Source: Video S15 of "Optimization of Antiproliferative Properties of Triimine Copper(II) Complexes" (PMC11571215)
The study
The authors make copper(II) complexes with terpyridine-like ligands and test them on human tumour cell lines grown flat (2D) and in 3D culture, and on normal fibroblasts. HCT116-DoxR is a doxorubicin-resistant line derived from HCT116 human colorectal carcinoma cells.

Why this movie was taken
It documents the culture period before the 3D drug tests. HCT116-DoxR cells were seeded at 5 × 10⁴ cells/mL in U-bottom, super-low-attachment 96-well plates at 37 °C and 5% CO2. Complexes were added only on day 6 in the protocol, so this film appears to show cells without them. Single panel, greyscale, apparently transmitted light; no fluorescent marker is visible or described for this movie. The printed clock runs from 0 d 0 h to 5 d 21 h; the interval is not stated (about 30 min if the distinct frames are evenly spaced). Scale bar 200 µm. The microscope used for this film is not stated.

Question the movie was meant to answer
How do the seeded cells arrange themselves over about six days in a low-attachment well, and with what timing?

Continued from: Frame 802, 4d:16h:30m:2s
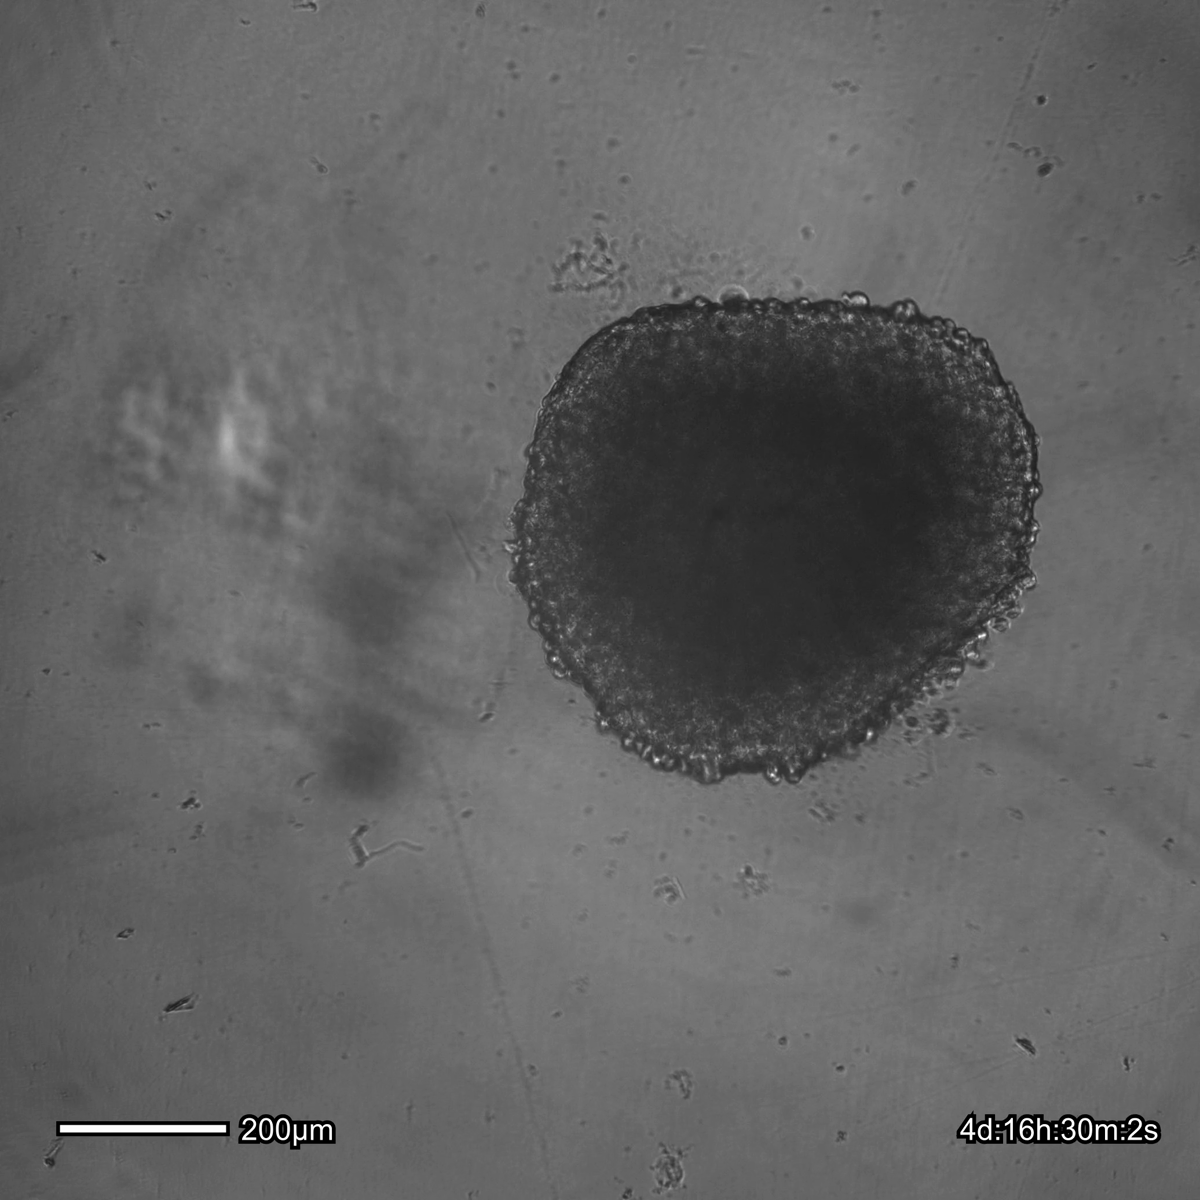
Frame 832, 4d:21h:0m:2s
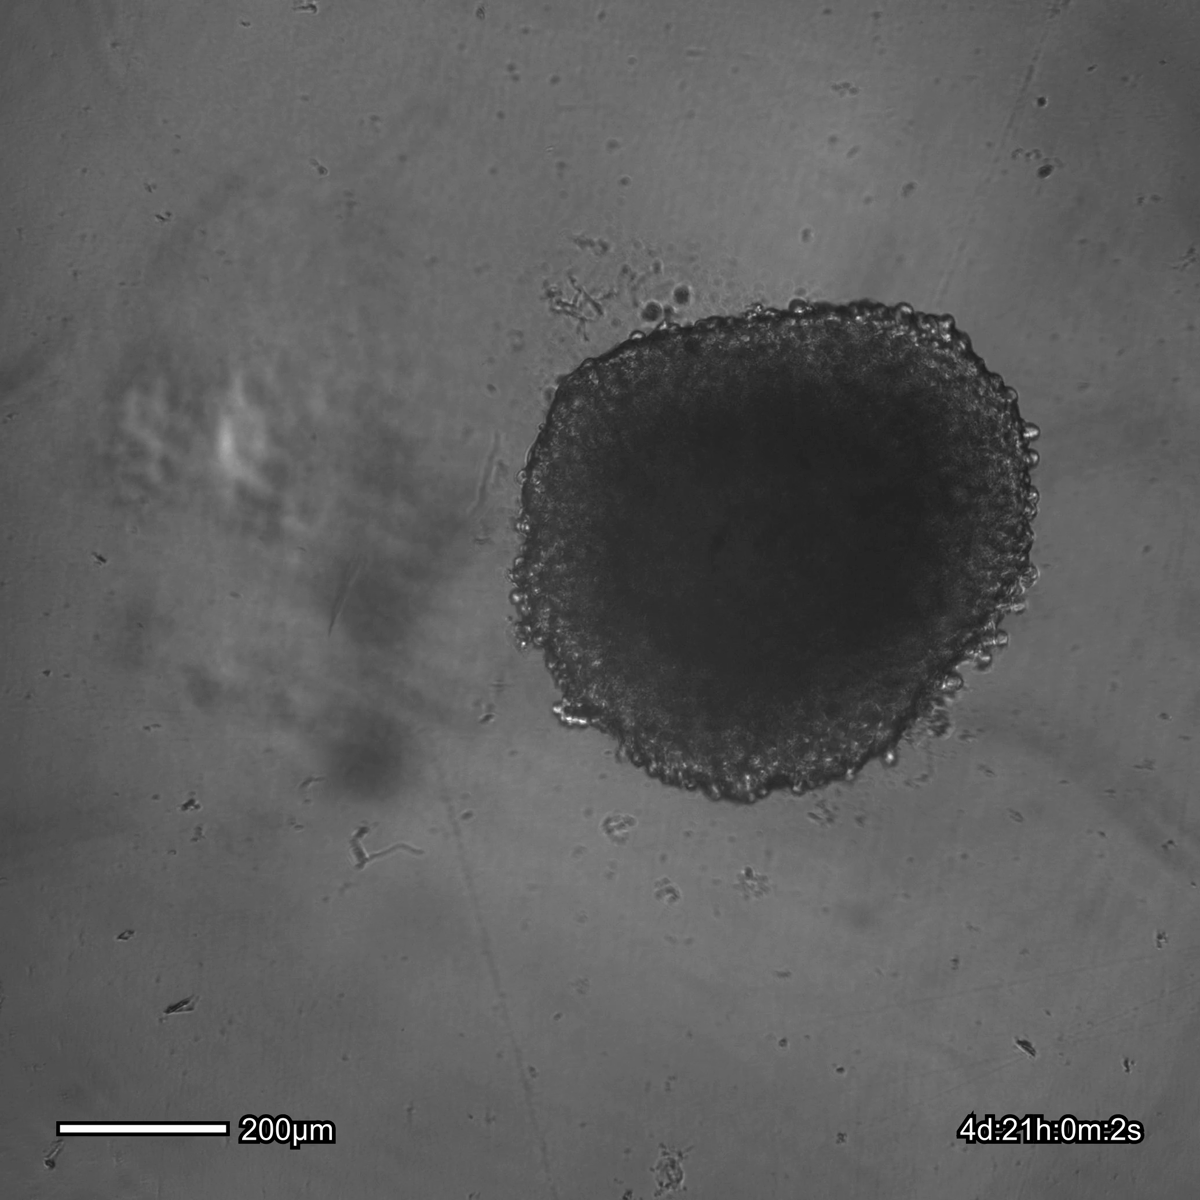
The HCT116-DoxR spheroid is behaving as one cohesive body, and it has just partly reversed its earlier turn. Its outline hardly changes until 20 h. Then, within an hour, the flat top tilts, the left-rim clumps drop and the right-rim cells rise together, which fits a counterclockwise turn of roughly 10°. Fixed marks on the well stay put, but loose fragments shift and the light through the well dips in the same half hour, so fluid motion or plate handling probably rocked the unanchored mass. Active cell migration is a weaker explanation. This supports rotation over reshaping for the previous change, and suggests that turn too may have been passive.

The footprint changes by about 1% in these 4.5 h, too short a time to separate slow growth from none. The rim cells keep their neighbours through the turn, but many still protrude. From about 19.5 h, one and then two dark, cell-sized bodies lie beside the upper-left rim. They may be shed, dying cells, although displaced debris is possible.

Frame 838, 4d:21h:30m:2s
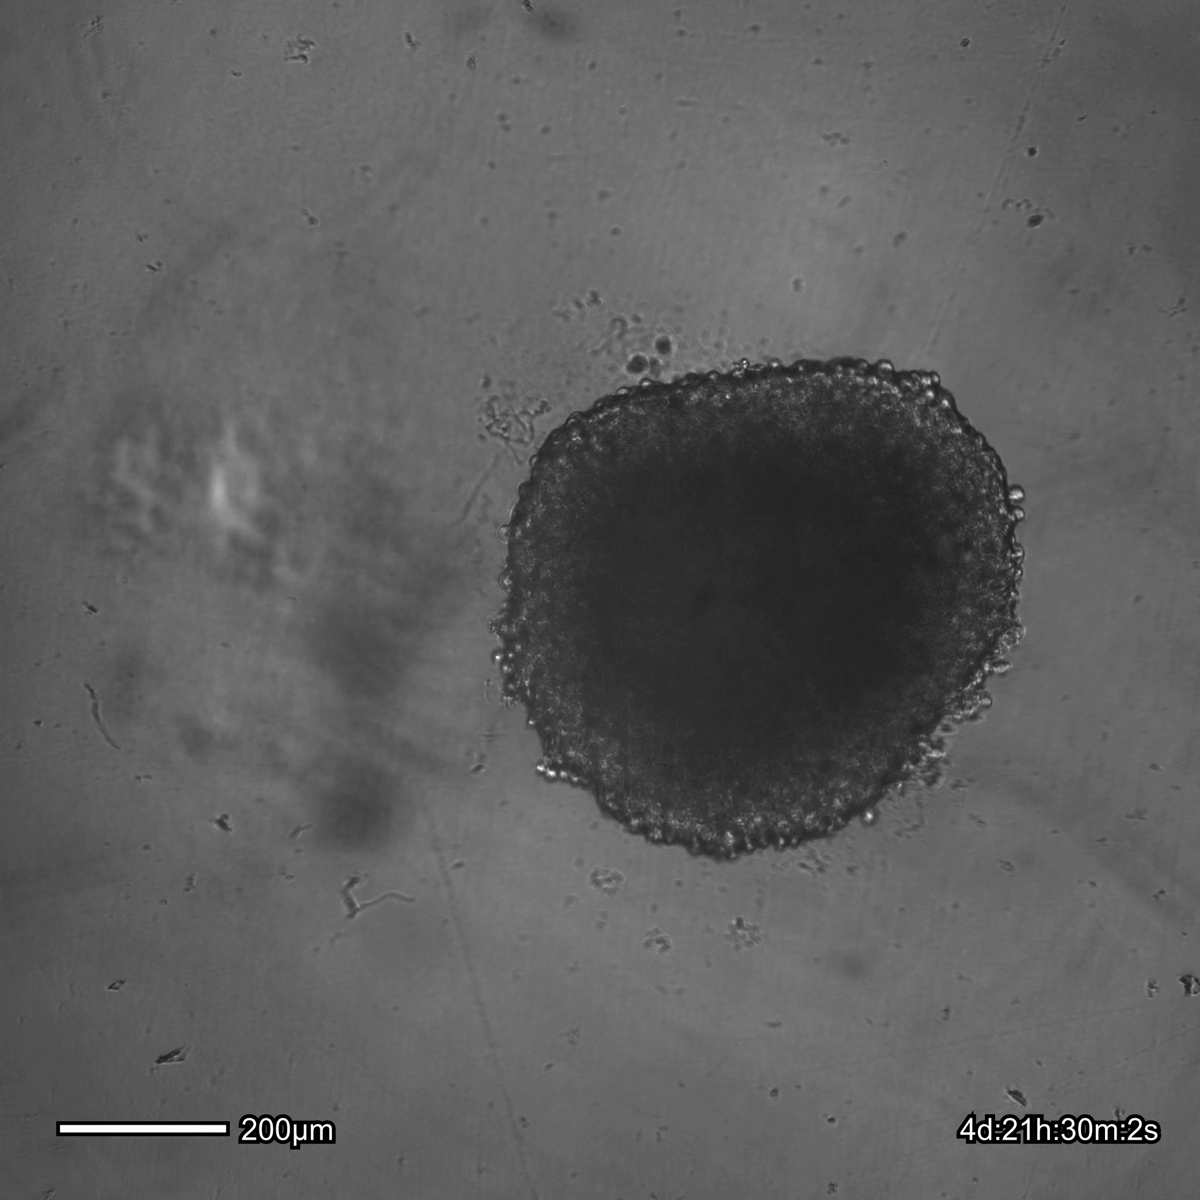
The HCT116-DoxR spheroid did not visibly grow, compact or turn in this half hour, which suggests its cells are now bound tightly enough to hold a steady shape. Its apparent displacement of about 60 µm is mostly a change of view, because fixed marks on the well shift almost equally; any movement over the floor is only about 10 µm. Width and height are unchanged, and rim landmarks such as the right-hand cell pair and the lower-left cluster keep their places.

The branched fragment cluster beyond the upper-left rim appears to have slid roughly 100 µm down that flank, while the spheroid barely moved. That fits fluid carrying light, unattached debris more readily than a heavy, cohesive tissue. The two dark, cell-sized bodies stay beside the rim, so they may be loosely tethered or simply resting on the floor; this slightly favours shed cells over drifting debris. Rounded rim cells still protrude.

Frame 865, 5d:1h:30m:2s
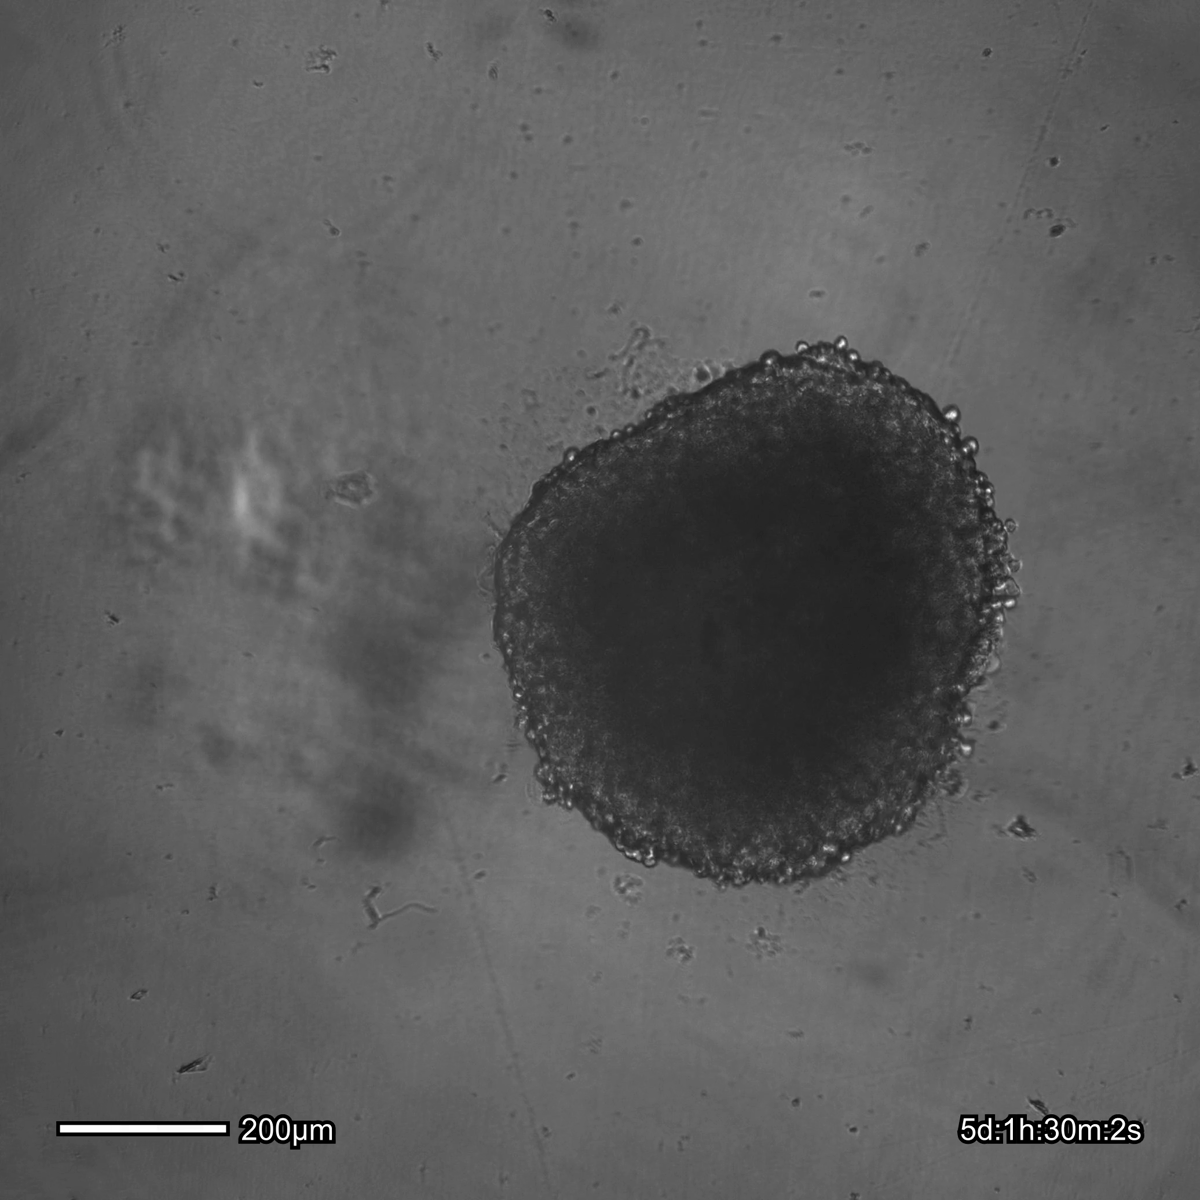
The HCT116-DoxR spheroid is rocking as one cohesive body, with no sign that its tissue is reorganising. It turns counterclockwise by roughly 15 to 20° by 22 h 30 min, drifts partly back by about 0 h 30 min on day 5, then swings roughly 20° counterclockwise again between 1 h and 1 h 30 min. The right-hand cells and bright lower-left cluster travel together in the same order, so adhesion is transmitting the motion through the whole mass.

These reversals favour passive rocking, probably by fluid motion or plate handling, over coordinated cell migration. Loose debris is redistributed over the same hours, and a clump now lies well beyond the left flank.

When the mass returned near its starting orientation, its footprint was almost unchanged, so its taller outline now reflects turning more than growth. Only one dark body is clear at the upper-left rim; the other may be hidden or displaced, which weakens my case for shed cells over drifting debris.

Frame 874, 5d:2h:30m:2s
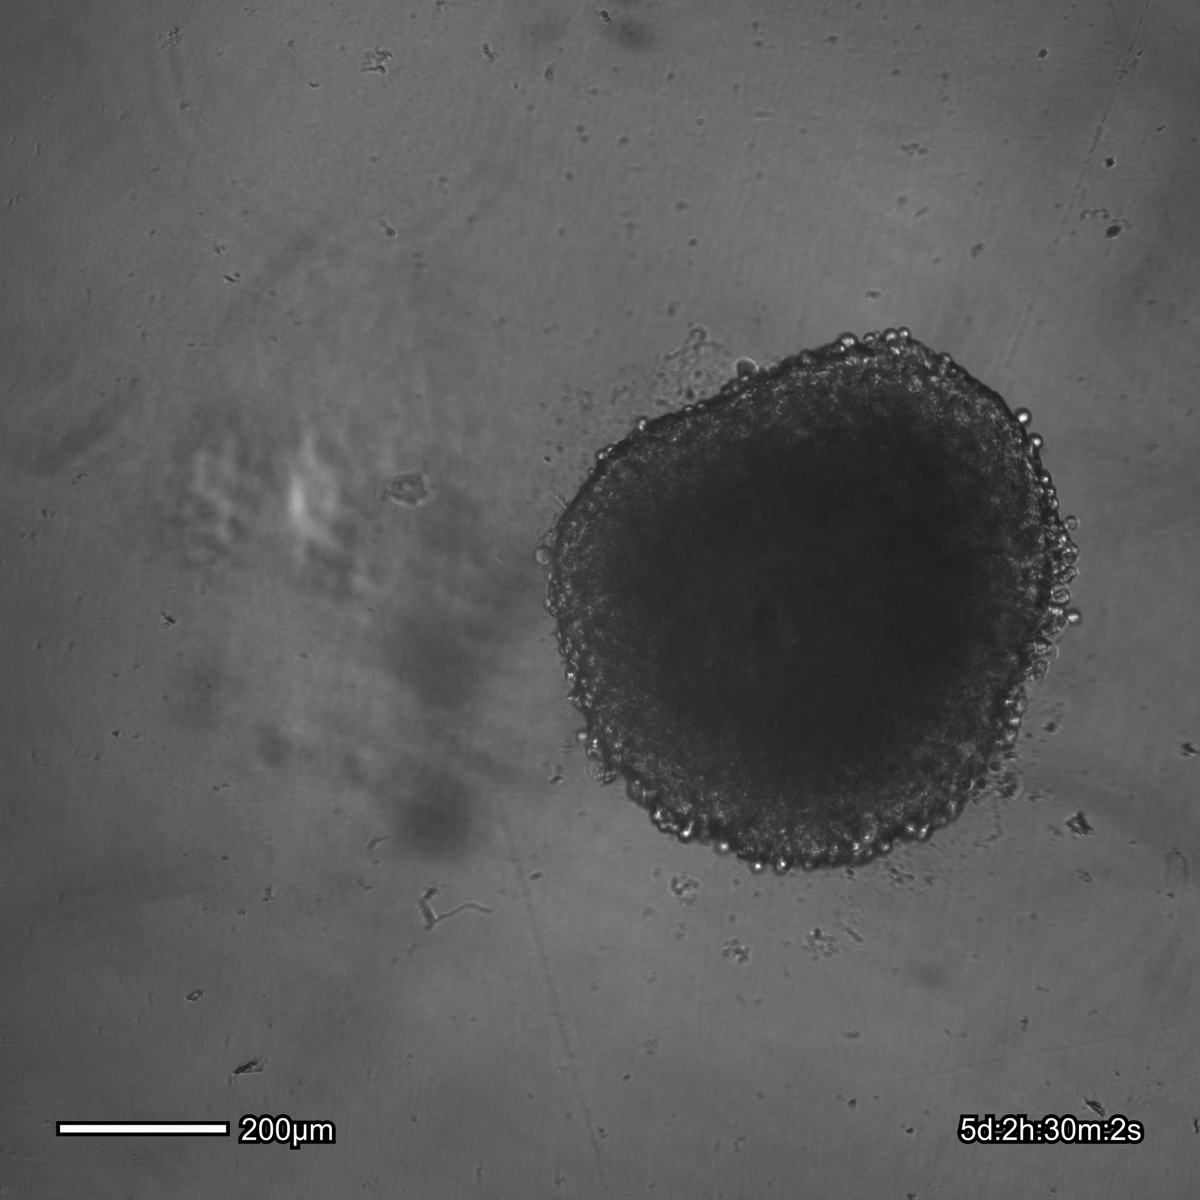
The HCT116-DoxR spheroid is still behaving as one cohesive body, held at a steady size while it is nudged about on a surface it cannot grip. Its footprint stays near 0.64 by 0.62 mm, so an hour shows no net growth or compaction. Fixed marks on the well account for most of its apparent displacement. Relative to them the spheroid shifts only about 15 µm, mainly by 2 h, then turns back clockwise by roughly 5° in the next half hour, as the right-hand cell pair drops while left-rim cells rise. Another reversal fits passive rocking, though it shows only that rim cells are attached well enough to travel with the mass.

The dark, cell-sized body at the upper left now touches the rim, and a rounded cell stands out clearly on the left flank. Turning may have exposed both; shedding or rounding for division remains possible, but neither is seen happening. The surface is still not sealed smooth.

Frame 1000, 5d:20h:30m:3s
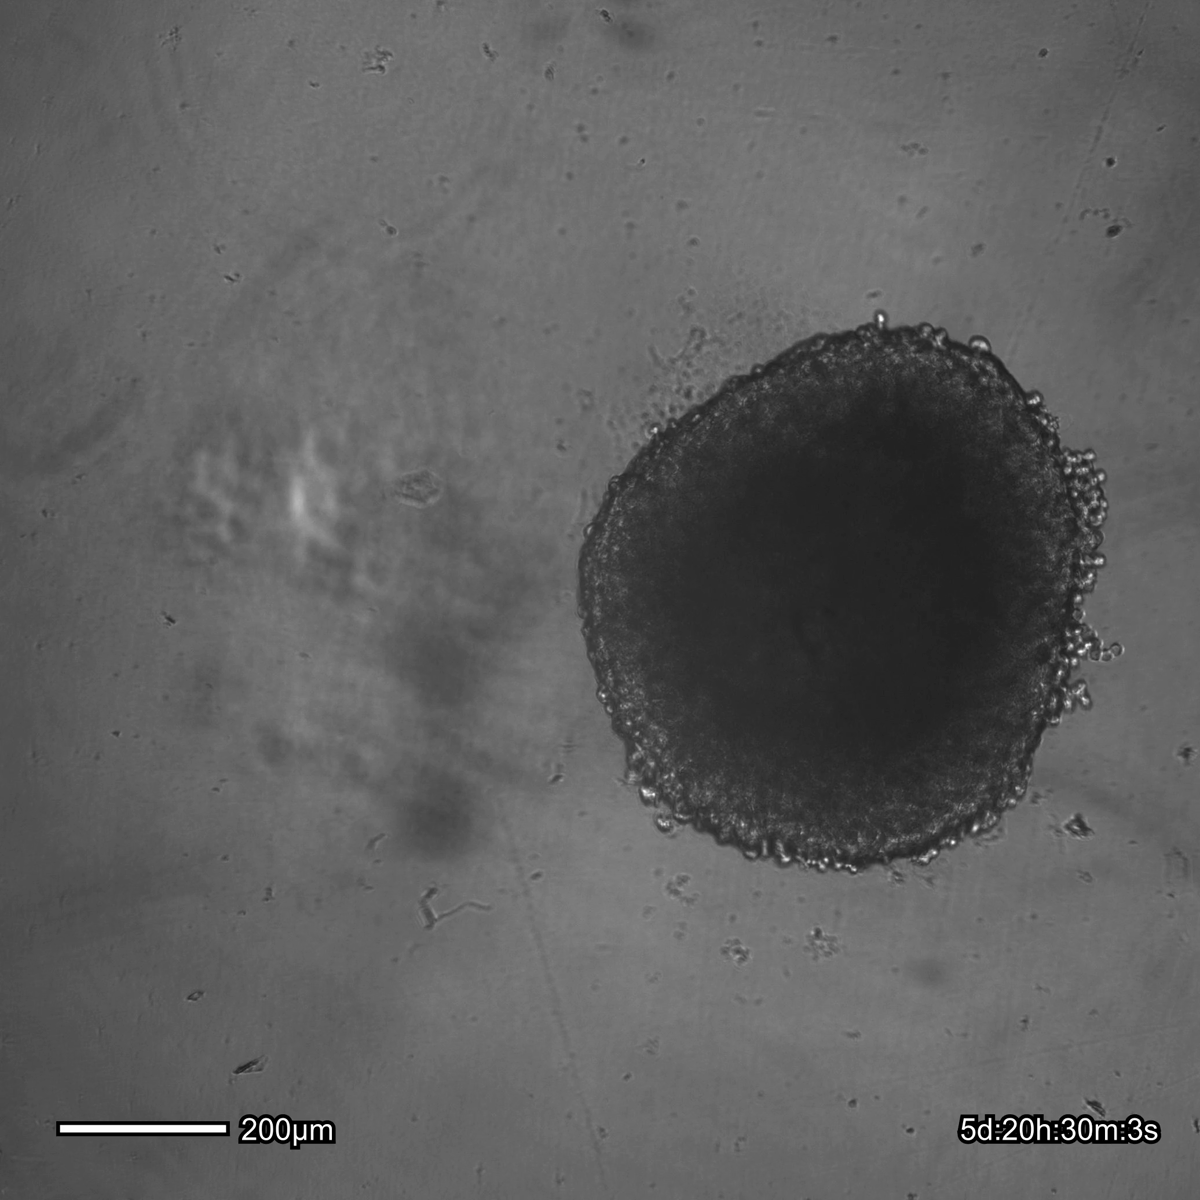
The HCT116-DoxR spheroid is growing slowly while its surface becomes uneven: one flank tightens as the opposite flank accumulates loosely attached cells. After swinging counterclockwise by about 15°, mostly around 4 h, and partly back by 6 to 9 h, the body hardly turns, yet its footprint gains about 4% and its mean width reaches 0.64 mm. Its right flank gathers protruding round cells into small grape-like clumps, most prominent by 20 h 30 min, while the upper-left rim grows smoother.

The clumped cells look bright and sharply outlined, so they are probably still membrane-intact. In other spheroids, outer cells divide most because nutrients reach them first; here, daughters could bud outward where adhesion is too weak to draw them in. Parental HCT116 cultures also leave round, unincorporated cells at the spheroid border, including a subpopulation that has lost P-cadherin (PMC5773514), which could explain poorly held cells in this line too. Shed, dying cells lodging there, or passive collection after rocking, remain possible, as no division or detachment is resolved.

The slow widening fits surface growth only partly offset by compaction and loss. As the protocol's day-6 drug addition nears, this is a cohesive spheroid with a leaky surface; its dark core still says nothing about viability.

